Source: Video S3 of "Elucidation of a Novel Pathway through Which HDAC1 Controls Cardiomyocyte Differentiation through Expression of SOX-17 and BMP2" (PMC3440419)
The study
The authors make mouse ES cells with a stable shRNA knockdown of the histone deacetylase HDAC1, let them differentiate as embryoid bodies (EBs), and ask what HDAC1, Sox-17 and BMP2 do in differentiation towards heart muscle cells. EBs are formed in hanging drops for 2 days, then plated on gelatin-coated dishes.

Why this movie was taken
It is one of four videos comparing EBs from wild-type cells, HDAC1-knockdown cells, knockdown cells with ectopic Sox-17, and knockdown cells treated with BMP2. By caption and file order, this one shows the knockdown with Sox-17 expressed from a plasmid. It is a single view that appears to be transmitted light; no fluorescent marker is mentioned, and the brown tones are not described as a stain. The day of differentiation, frame interval, playback speed and scale are not stated, and no clock or label is visible in the frames supplied. The image has a fine grid-like texture, possibly from filming a screen (unsure).

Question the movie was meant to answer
Is there any spontaneous contraction in this EB or not, and if so, where and in what pattern?

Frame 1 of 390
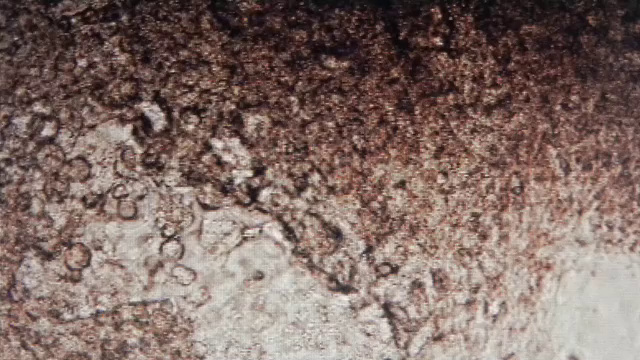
The embryoid body has attached to the dish and spread into a multilayered mass, where ES cell descendants can differentiate into several lineages, heart muscle among them. Its thickest part scatters most light and looks densest, and the tissue thins through a looser, partly streaked outgrowth toward bare or very thinly covered substrate. A sharp, ragged margin borders one clearing, where rounded, refractile bodies sit on or beside flatter material; they could be loosely attached cells, dying cells or small vesicles, and shape alone cannot decide.

In other work, cardiomyocytes in such bodies beat spontaneously: membrane depolarisation admits calcium, sarcomeres shorten, and gap junctions spread the beat, so a coupled patch tugs on its non-muscle neighbours. HDAC1 removes acetyl groups from histones and helps reset gene expression as cells leave pluripotency. Sox-17 is an endodermal transcription factor, and endoderm-derived signals, BMP2 among them, can push mesoderm toward a cardiac fate. If lost Sox-17 activity is what limits the knockdown cells, restoring it should bring back beating muscle.

This still frame shows living architecture but neither cell identity nor contraction. The test is whether tissue is repeatedly displaced and recoils locally, with the margin and rounded bodies as natural position markers, rather than the whole view shifting together.

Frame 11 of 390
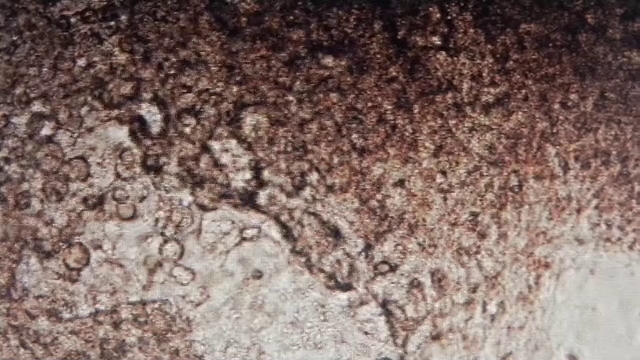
The embryoid body rests for the first seven or so frames, then a local pull begins that behaves like contracting muscle. Tissue around the rounded bodies and the granular cell cluster beside the clearing stirs first, near frames 8 to 9. By 10 to 11 the thick mass next to the ragged margin is sliding toward the clearing, the margin's dark rim grows heavier, and a small bright body beside it opens from a sliver toward a box. The clearing speck and the dense mass farther from the margin barely move.

That difference between neighbours argues against a shift of the dish. Coupled cardiomyocytes in or beneath the mass would do this: depolarisation spreads through gap junctions, sarcomeres shorten, and attached non-muscle cells are dragged along. The short delay between the two sites is what a spreading beat would give, although passive dragging could also delay the margin.

The pull is still growing at frame 11 and no recoil has been seen, so this is a probable contraction. A return to the resting outline, then repetition at the same site, would establish beating muscle.

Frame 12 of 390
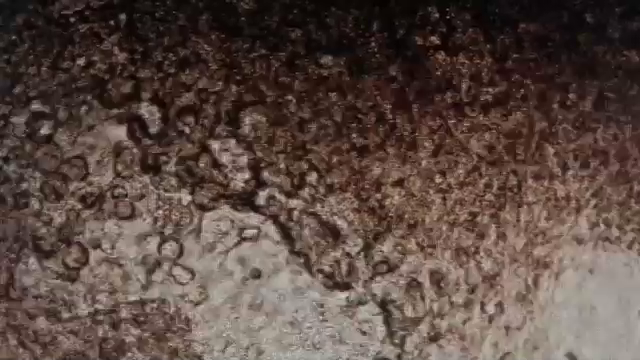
The embryoid body goes on contracting and is now close to its fullest pull. The small bright body beside the ragged margin is wide open as a box, the granular cell cluster has slid over the tiny bead beneath it, and the mass by the margin is displaced farther toward the clearing than a frame earlier.

The whole view also dims by about a third at this frame, bare clearings included. That is a change in recording exposure that happens to fall during the pull. It smears fine texture, but it does not account for tissue by the margin being displaced while the clearing speck and the larger rounded bodies keep their shapes and places.

If cardiomyocytes are pulling, their calcium is still high and crossbridges are still cycling, which holds the passive neighbours stretched. Recoil has yet to be seen. Whether Sox-17 restored this muscle cannot be read from one contraction in one embryoid body.

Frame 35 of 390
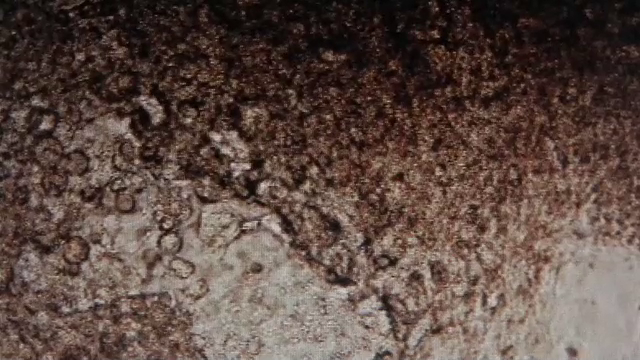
The embryoid body relaxes from its contraction and then rests. The small bright body beside the ragged margin is a box until about frame 15, the mass by the margin has recoiled about halfway by 16, and nearly all the way by about 21. The tiny bead below the granular cell cluster comes back into view, and the bright gaps in the mass regain the outlines they had at the start. These hold through 35.

This supplies the recoil that makes muscle the best explanation: as calcium is pumped back into stores and out of cardiomyocytes, crossbridges release and the stretched neighbours spring back. The pull rises within about four frames and takes about twice as long to decay, as expected when activation is quick and calcium clearance slower.

Later in the interval the margin, rounded bodies and clearing speck all shift the same way, so that slow movement is of the dish or camera. One complete contraction shows that the tissue can pull; a second at the same site would be needed for a rhythm.

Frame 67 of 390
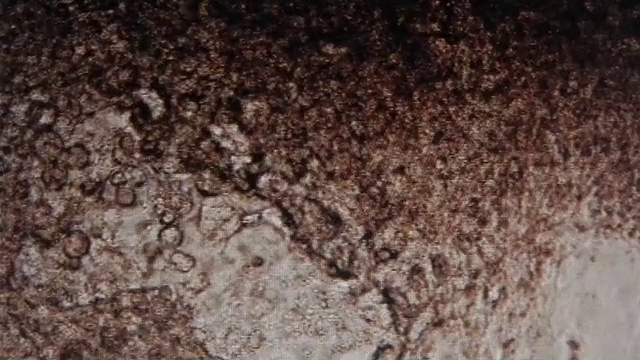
The embryoid body contracts a second time at the same site, so it is beating. Motion begins around the rounded bodies and granular cell cluster near frame 44 and reaches the ragged margin by 46, where the small bright body opens from a sliver to a box. It holds to about 51 and is a sliver again by 56. The bright gaps in the adjoining mass and the cell cluster deform and recover with it, while the clearing speck moves far less.

The margin's half-way point comes about 35 frames after the first pull's, at frame 11. Each pull lasts roughly a third of that spacing, so the tissue spends most of the cycle at rest. Pacemaker-like cells slowly depolarising during the pause, then triggering coupled cardiomyocytes, would give this pattern, with elastic neighbours restoring the margin.

Two contractions give only one interval, so regularity is untested. Without cardiac markers or controls the movie does not show that Sox-17 restored muscle.

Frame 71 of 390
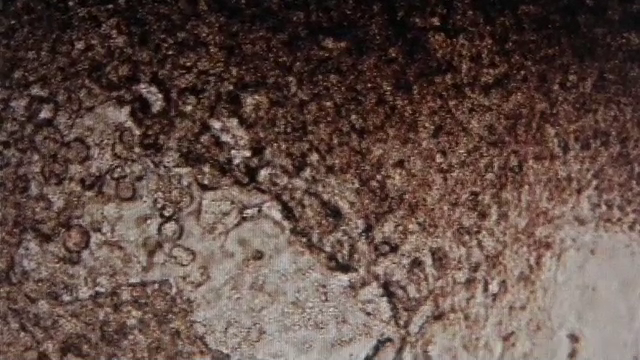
The embryoid body is quiet over these few frames, with no new pull on the ragged margin. The small bright body stays a sliver, the bright gaps in the adjoining mass keep their outlines, and any slight displacement is shared with the clearing speck and rounded bodies, as expected if the whole view moves. At the last frame, fine texture sharpens and tone changes across tissue and clearings together, without local deformation. This resembles the earlier view-wide changes and is most likely a recording refresh.

If cardiomyocytes caused the preceding excursion, the tissue is now probably at rest: calcium pumped back into stores and out of the cells, sarcomeres relaxed, and elastic neighbours holding the margin in place until the next depolarisation. The stillness fits such a pause, but it would look the same if no muscle were present, and the interval is too short to reveal a rhythm. The sliver changing again at this site would be the useful evidence.

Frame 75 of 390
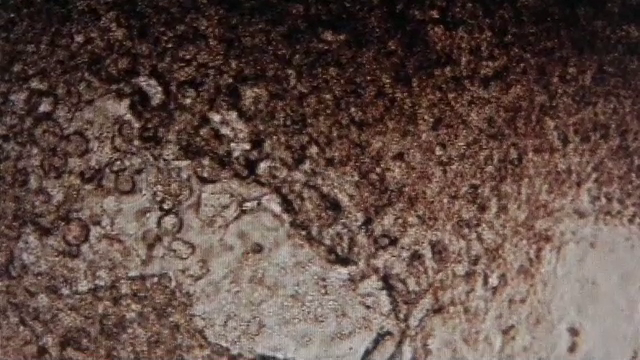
The embryoid body shows no new contraction over these few frames. The ragged margin, the rounded bodies, the speck in the clearing and the tissue edges on either side all shift the same way by about the same small amount. Their spacing is kept, and the small bright body beside the margin remains a sliver. Shortening cardiomyocytes should pull attached tissue more than a separate speck or the far side of the clearing, so movement of the dish or camera is the likeliest cause.

If muscle produced the earlier excursion, it is probably still relaxed between depolarisations, but this stillness would look the same without muscle. Nor does the interval show whether Sox-17 restored a regular beat. With the frame interval unknown, the pause cannot be turned into a beating rate.

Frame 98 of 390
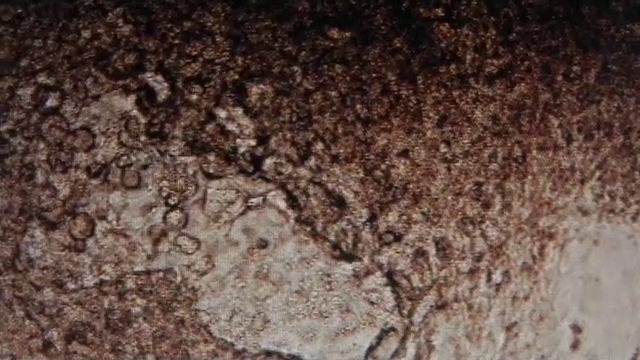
The embryoid body contracts and relaxes again at the same site, a third beat that makes a rhythm likely. Tissue around the rounded bodies moves by about frame 77; next to the ragged margin the small bright body starts to open by 79, is box-like at 83 and is largely back to a sliver by 87 to 90. The crescent-shaped gap and its neighbours in the mass distort and recover with it, while the clearing speck stays nearly in place, so a dish or camera shift does not explain it.

Coupled cardiomyocytes in or beneath the mass probably shorten together, then relax as calcium is removed, and the elastic tissue recoils. The margin reaches half its pull near frames 11, 46 and 80, so the two intervals are almost equal at 34 to 35 frames. Such even spacing suits spontaneous depolarisation by one dominant pacemaker-like site.

A refocus would not move neighbouring patches in different directions and by unequal amounts, as happens here. This view alone still cannot credit Sox-17.

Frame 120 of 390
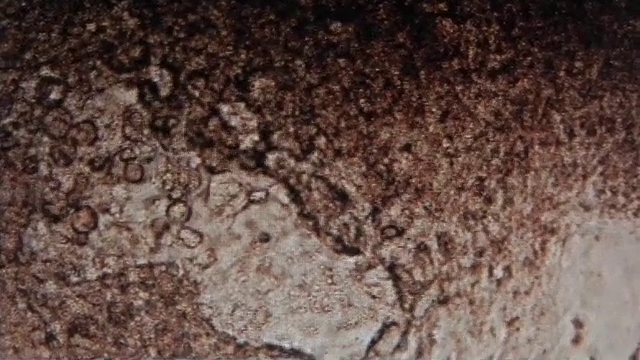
The embryoid body contracts again on time and is already relaxing by the end of the interval. Tissue around the rounded bodies and granular cell cluster begins to move at about frame 112. The margin follows: by 116 the small bright body beside it has opened from a sliver to its box-like outline, the rim has thickened, and the crescent-shaped and irregular gaps in the mass have deformed. The pull is greatest near 116 to 117. By 120 the mass by the margin has recoiled about halfway, although the bright body is still box-like.

The margin's half-way points, near frames 11, 46, 80 and 114, are 34 to 35 frames apart. Such regularity would suit pacemaker-like cells depolarising spontaneously and driving coupled cardiomyocytes, with the beat entering this view from the rounded-body side.

At each pull the mass slides toward the clearing by roughly a tenth of a large rounded body's width, and in places about a fifth, so the muscle pulls along the dish as well as perhaps tilting the margin. The clearing speck hardly moves. Even regular beating would not show that Sox-17 caused it without the knockdown-only comparison.

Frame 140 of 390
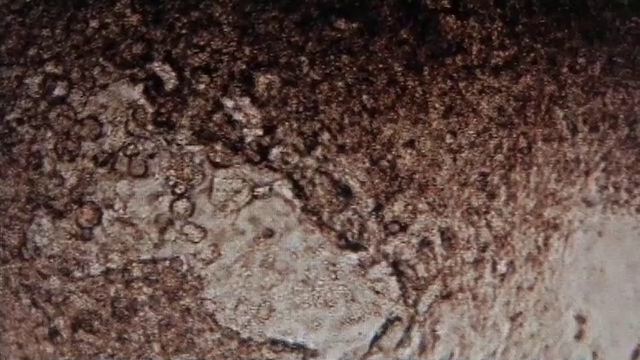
The embryoid body completes its relaxation: the tissue, already half recoiled at frame 120, is close to its resting form by 123 to 124, then rests through 140. The small bright body beside the ragged margin narrows from its box-like outline to a sliver. The pale gaps in the adjoining mass regain their resting outlines, and so does the granular cell cluster beside the clearing. The clearing speck and larger rounded bodies keep their shapes, and their slight later drift is shared across the view.

Each cycle is therefore a brief pull, about a third of the beat, and a longer pause. Cardiomyocytes would probably produce this as calcium is cleared, crossbridges release and stretched neighbours spring back, with pacemaker-like cells slowly depolarising during the pause.

If the spacing of 34 to 35 frames holds, the margin should be pulled again near frame 148. Sox-17's role cannot be read from this view alone.

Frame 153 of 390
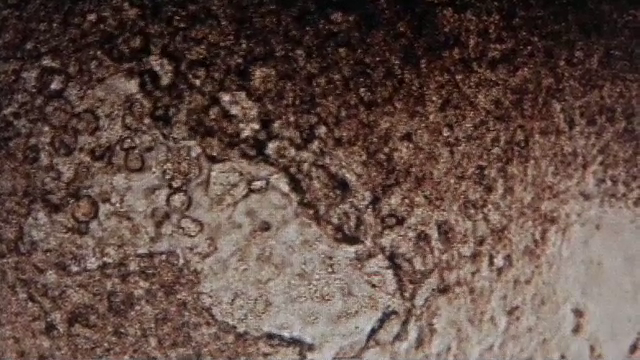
The embryoid body contracts again, slightly earlier than the spacing predicted, and has recoiled most of the way by the end. Motion starts around the granular cell cluster and rounded bodies near frame 142 and reaches the ragged margin over the next few frames. By 146 to 147 the small bright body opens from a sliver to a box-like outline, the pale gaps in the mass deform, and the cluster closes over the tiny bead beside its rounded neighbour. The pull peaks near 149. By 153 the margin is about two-thirds recoiled, though the bright body has not flattened completely.

The margin's half-way points, now near 11, 46, 80, 114 and 146, are 32 to 35 frames apart, so the rhythm is steady with a little variation, as spontaneous pacemaker-like cells could produce. The same order of movement, rounded-body side first and margin second, suggests that excitation arrives from that side through gap junctions, or that muscle there starts first and drags the rest.

That the pull stays local, leaving the clearing speck in place, fits contraction. Sox-17's contribution still needs the knockdown comparison.

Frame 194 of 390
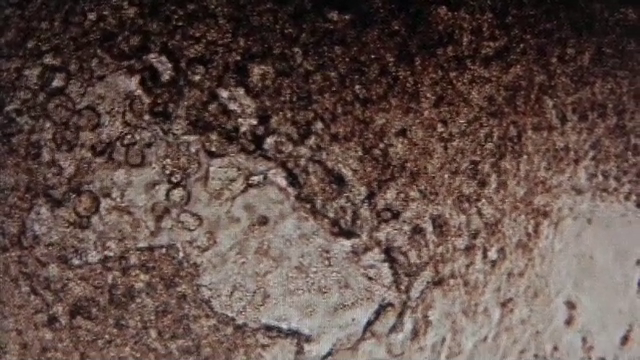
The embryoid body finishes relaxing from the last beat by about frame 156 to 160, rests, and then beats once more at full strength. Tissue on the rounded-body side starts to move at 178. By 180 the small bright body beside the ragged margin opens into its box, the margin's rim thickens and the granular cell cluster closes over its tiny bead. The pull is greatest near 183, and by 191 to 194 the resting outlines are back.

The margin's half-way point at 180 comes 34 frames after the one at 146, in line with earlier intervals, and the pull is as large as any before it. A constant size and constant site suggest that the same coupled cardiomyocytes are recruited each time, paced by spontaneously depolarising cells and relaxing as calcium is cleared.

Toward 194 the clearing speck, rounded bodies and far clearing's edge also move together, so that slower displacement is dish or camera drift with a small loss of magnification, not contraction.

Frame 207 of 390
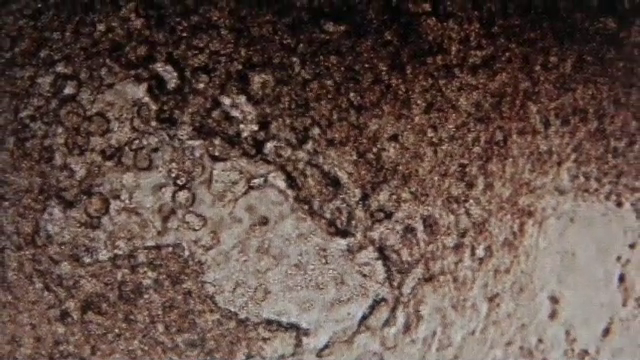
The embryoid body shows no recognisable contraction here, and it is probably resting between beats. Dense tissue, rounded bodies and the far clearing all creep toward the middle of the view, as if the whole body were drawing together. However, the specks in the bare far clearing move inward too, and new ones enter at its edge. Displacement grows steadily with distance from the central clearing, so a slight loss of magnification explains this better than shortening muscle.

Allowing for that, the ragged margin, the gaps beside it and the streaked outgrowth keep their relative arrangement, without the abrupt local deformation and recoil seen before. The small bright body beside the margin shows no clear, sustained opening.

If cardiomyocytes drove the earlier pulls, they are probably relaxed with calcium low while pacemaker-like cells slowly depolarise. The last probable pull, near 180, puts the next around 211 to 217, so this quiet fits the rhythm without adding a beat.

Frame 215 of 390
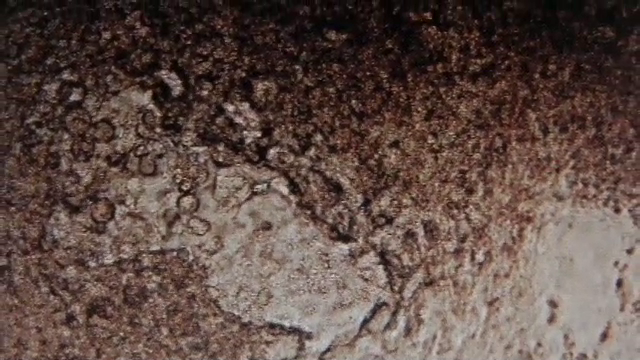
The embryoid body shows no clear contraction through frame 215, although the earlier spacing put the next pull at about 211 to 217. Around the granular cell cluster, tiny beads become slightly more distinct near 211, but the small bright body beside the ragged margin does not open in a sustained way. The gaps in the mass also lack the coordinated deformation seen in earlier pulls, so this is too weak to count as a beat.

Tissue and rounded bodies creep inward, most at the far end from the bare clearing, whose edge hardly moves. This gradual change probably continues the slight magnification loss, with some drift, rather than muscle drawing the tissue together.

If cardiomyocytes are pacing this tissue, they may still be relaxed, with the next depolarisation slightly late, as pacemaker-like cells can vary. A weak beat or one out of focus could also be missed. A continued absence beyond about 217 would weaken the regular rhythm without undoing the earlier local pulls.

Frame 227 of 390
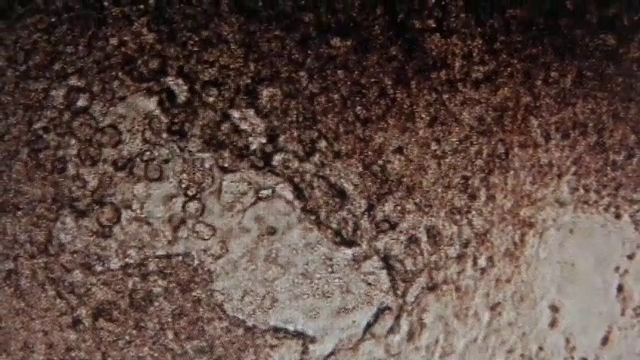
The embryoid body contracts again and largely relaxes, at the late end of the window predicted from the earlier spacing. Tissue on the rounded-body side moves first, near frame 216. By 218 to 219 the small bright body beside the ragged margin opens into its box-like outline, the pale gaps in the mass deform and the granular cell cluster closes over its tiny bead. The pull peaks near 221. The bead starts to reappear at 223 and is clear again by 225 to 227, while the bright body flattens but has not fully returned to a sliver. The rounded bodies and clearing speck keep their shapes and share only a small drift.

The margin's half-way point comes about 38 frames after the one at 180, so the quiet through 215 was a slightly long pause, not a missed beat. Repeated recoil at one site suits coupled cardiomyocytes shortening quickly, then relaxing more gradually as calcium is pumped away.

Because neighbouring patches move in different directions and not all at the same moment, periodic refocusing does not explain these pulls. Sox-17's part still needs the knockdown comparison.

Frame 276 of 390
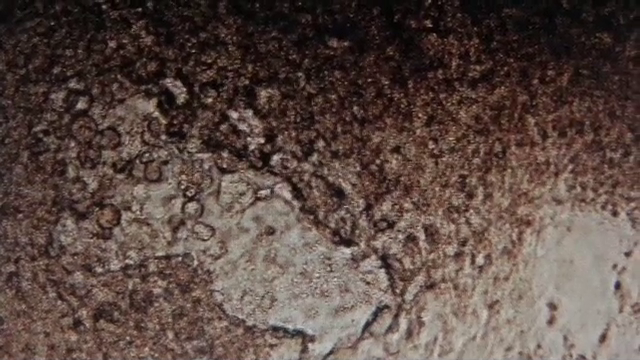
The embryoid body finishes relaxing, rests, and completes another contraction close to the expected time. The mass by the ragged margin is nearly back in place by about frame 230, and the small bright body has settled to a sliver by 243 to 251. Tissue on the rounded-body side stirs at about 253. The margin follows within a few frames: the bright body opens into its box and the neighbouring dark-rimmed gaps deform, with the greatest pull near 257. By 260 to 262 recoil is well under way, and from about 266 to 276 the resting outlines return. The rounded bodies and clearing speck keep their shapes.

The margin's half-way point at 256 comes about 38 frames after the previous one, as did that one after its predecessor, so the beat is running slightly slower here than before. Small shifts like this are expected when spontaneously depolarising cells set the pace.

The same order and the same site recur, as expected if one coupled cardiomyocyte patch is excited from the rounded-body side and pulls on passive neighbours. Sox-17's contribution still depends on the knockdown comparison.

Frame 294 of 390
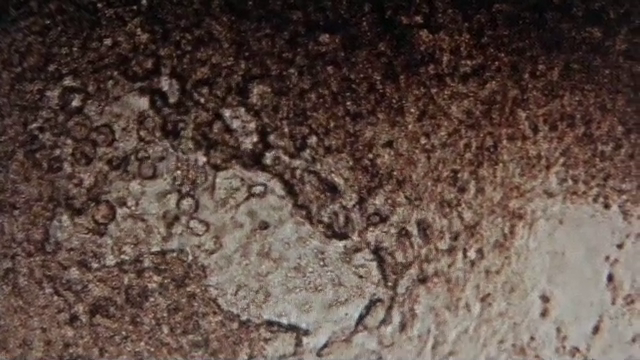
The embryoid body rests, then contracts again and is just past its fullest pull at frame 294. Tissue on the rounded-body side moves first, near 288. By 291 the small bright body beside the ragged margin goes from a sliver to a closed box. With it, the margin's rim becomes heavier, the pale gaps in the mass gain thick dark outlines, and the granular cell cluster closes over its tiny bead. The far end of the margin and the nearby streaked outgrowth join slightly later, drawn toward the margin. The clearing speck and the far clearing's debris keep their shapes, and the small displacement they share by 294 is probably dish or camera drift.

The margin's half-way point comes 35 frames after the one at 256, so the rhythm is not slowing further. The contraction crosses from the rounded-body side to the far end of the margin in a few frames, as expected if gap junctions pass excitation along a cardiomyocyte patch. Passive dragging of attached neighbours could explain part of that delay.

Most of the recoil is still to come, and Sox-17's role still needs the knockdown comparison.

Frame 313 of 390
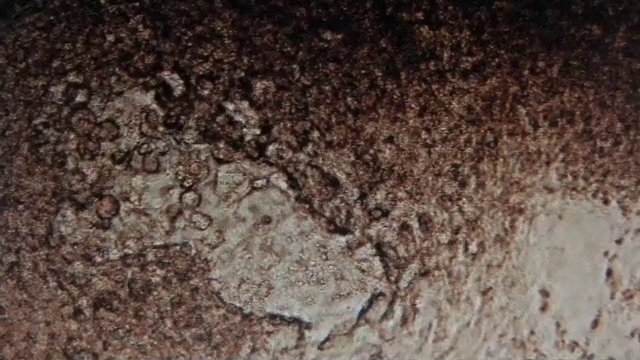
The embryoid body relaxes within about seven frames of the pull seen at 294, then rests through 313. By 297 the small bright body beside the ragged margin is already flattening, the tiny bead below the granular cell cluster is visible again, and the irregular pale gap in the mass lengthens toward the margin. By 300 to 303 the body is a sliver, and these outlines then hold. The rounded neighbour and clearing speck keep their shapes, so the recoil is local.

Cardiomyocytes probably drive this as calcium is pumped back into stores and out of the cells, freeing crossbridges so stretched neighbours can spring back. The mass by the margin is nearly back in place about 10 frames after it was half pulled, against about 12 after the pull near 218 and 10 after the one near 256. Relaxation is therefore much the same from beat to beat, as expected if the same cells handle similar calcium each time.

If the spacing holds, the margin should be pulled again around 322 to 329. Regular contraction is the best reading, but Sox-17's contribution still needs the knockdown comparison.

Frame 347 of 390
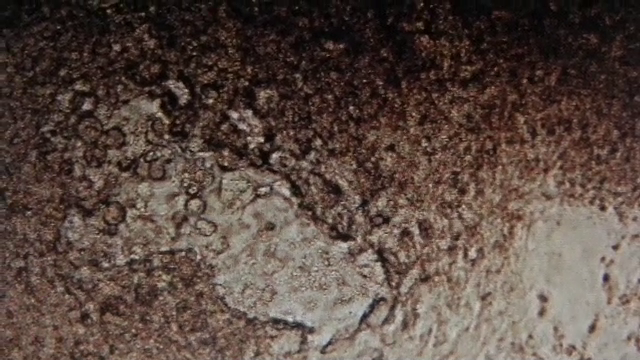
The embryoid body contracts and relaxes once more, inside the window predicted in my last note. The tissue is still at rest at 319. By 324 the small bright body beside the ragged margin has opened into its box-like outline, the pale gaps in the mass have deformed, and the granular cell cluster has closed over its tiny bead. By 330 the bead is showing again, while the bright body and adjoining gaps are still partly pulled. By 336 all have their resting outlines, which hold through 347.

The onset follows the previous one by about 28 to 36 frames, so the rhythm persists late in the movie. The staggered recovery probably reflects cardiomyocytes relaxing as calcium falls, while differently attached neighbours recoil at different rates. The rounded bodies and clearing speck keep their shapes, and their displacement by 347 is largely shared with debris in the far clearing, as in dish or camera drift. This strengthens the evidence for regular beating, but not for Sox-17 as its cause.

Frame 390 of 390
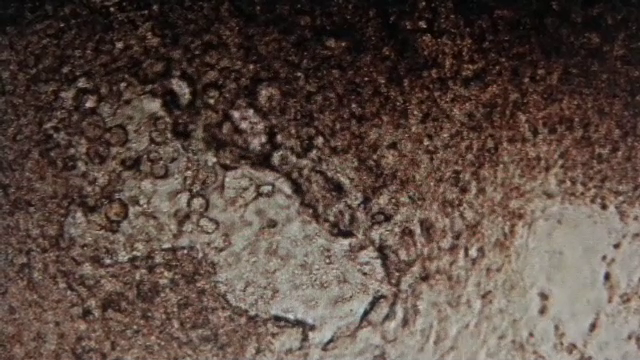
The embryoid body completes one more contraction and starts another as the movie ends. Tissue on the rounded-body side and the granular cell cluster begin to move near frame 353, and by 356 the margin is well pulled, with the small bright body a box and the tiny bead hidden. The pull is greatest near 359, recovery is under way at 361 and nearly complete by 368, and the resting outlines hold to about 386. From 387 to 388 the rounded-body side moves again. At 390 the bright body is a box, the bead is hidden, the adjoining mass has heavier rims and the pull is still growing; its peak and recoil are not recorded.

The margin's half-way points at 356 and 390 are 34 frames apart, keeping the established spacing. Spontaneous, regular beating is therefore the best reading, probably from pacemaker-driven, coupled cardiomyocytes in or beneath the thick mass. The loop-shaped bodies beyond the cluster change outline too while the clearing speck stays put, so the moving area includes that side, where each beat appears first.

The movie supports regular local beating in this embryoid body, but crediting Sox-17 requires the knockdown-only comparison, and cardiac markers would be needed to confirm muscle.

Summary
The attached embryoid body has spread into a thick mass with thinner outgrowth, and it beats regularly. Tissue beside one ragged margin slides toward the neighbouring clearing, the small bright body there opens from sliver to box, and everything recoils. The likeliest engine is a patch of coupled cardiomyocytes in or beneath the mass. Pacemaker-like cells would depolarise, calcium would enter and sarcomeres would shorten; as calcium is cleared, stretched passive neighbours would spring back.

Twelve pulls occur. The margin is half pulled near frames 11, 46, 80, 114, 146, 180, 218, 256, 291, 325, 356 and 390; the last is still rising when the movie ends. Intervals are 31 to 38 frames, averaging 34.5. Each complete pull lasts about 11 to 13 frames, a third of the cycle, and all are similar in size. A drop in exposure at frame 12 falls within the first pull and partly hides it. Slow shared displacements and a roughly 14% loss of magnification, mostly between 180 and 220, are recording effects.

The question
Yes: this embryoid body contracts spontaneously and rhythmically. The largest movement is in the mass by the margin, typically a tenth of a large rounded body's width and in places about a fifth. The moving area also takes in the tissue around the rounded bodies and granular cluster, and the streaked outgrowth at the far end of the margin. The central clearing and the dense mass farther away move much less. In every complete beat the rounded-body side moves first and the far end of the margin one to four frames later. Different directions and times of movement in neighbouring patches, with the clearing nearly still, exclude dish movement and make refocusing an unlikely cause.

In the companion movies, the wild-type embryoid body beats at more than one small site, about every 39 to 52 frames, and the BMP2-treated knockdown about every 76. The same measurement finds no repeating local movement in 172 frames of the knockdown alone, although it detects artificial pulls added to its lighter tissue. The darkest masses there have too little texture to judge. This fits Sox-17 restoring beating, but with one embryoid body per condition. The contracting cells are not identified, and rates cannot be given or compared without the frame intervals.

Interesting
The beat crosses the view in a constant order. A pacemaker site on, or beyond, the rounded-body side would explain this; muscle there simply dragging the rest could explain part of it. I am confident of the order, less of the cause. Calcium or voltage mapping, with and without a gap-junction blocker, would separate them.

Intervals vary by only about 6% and do not drift steadily, with two longer pauses near 218 and 256. Relaxation is as constant: the margin is nearly back in place 10 to 12 frames after it is half pulled. One dominant pacemaker and stable calcium handling are my guess, with moderate confidence. Blocking the pacemaker current should lengthen the pause without changing the recoil.

How Sox-17 would act is not visible here. In other work, direct contact with endoderm-like cells, but not their conditioned medium, induced cardiac progenitors from mouse ES cells (PMC3462754), so Sox-17 may work through endoderm neighbours rather than inside muscle. A later study found that HDAC1-depleted mouse ES cells did beat, starting on day 10 instead of days 12 to 15 but for a shorter time (PMC6121517). The need for HDAC1 may therefore depend on the cell line, the degree of loss or the day examined. Mixing Sox-17-expressing and knockdown-only cells, with troponin staining, would show which cells need Sox-17.

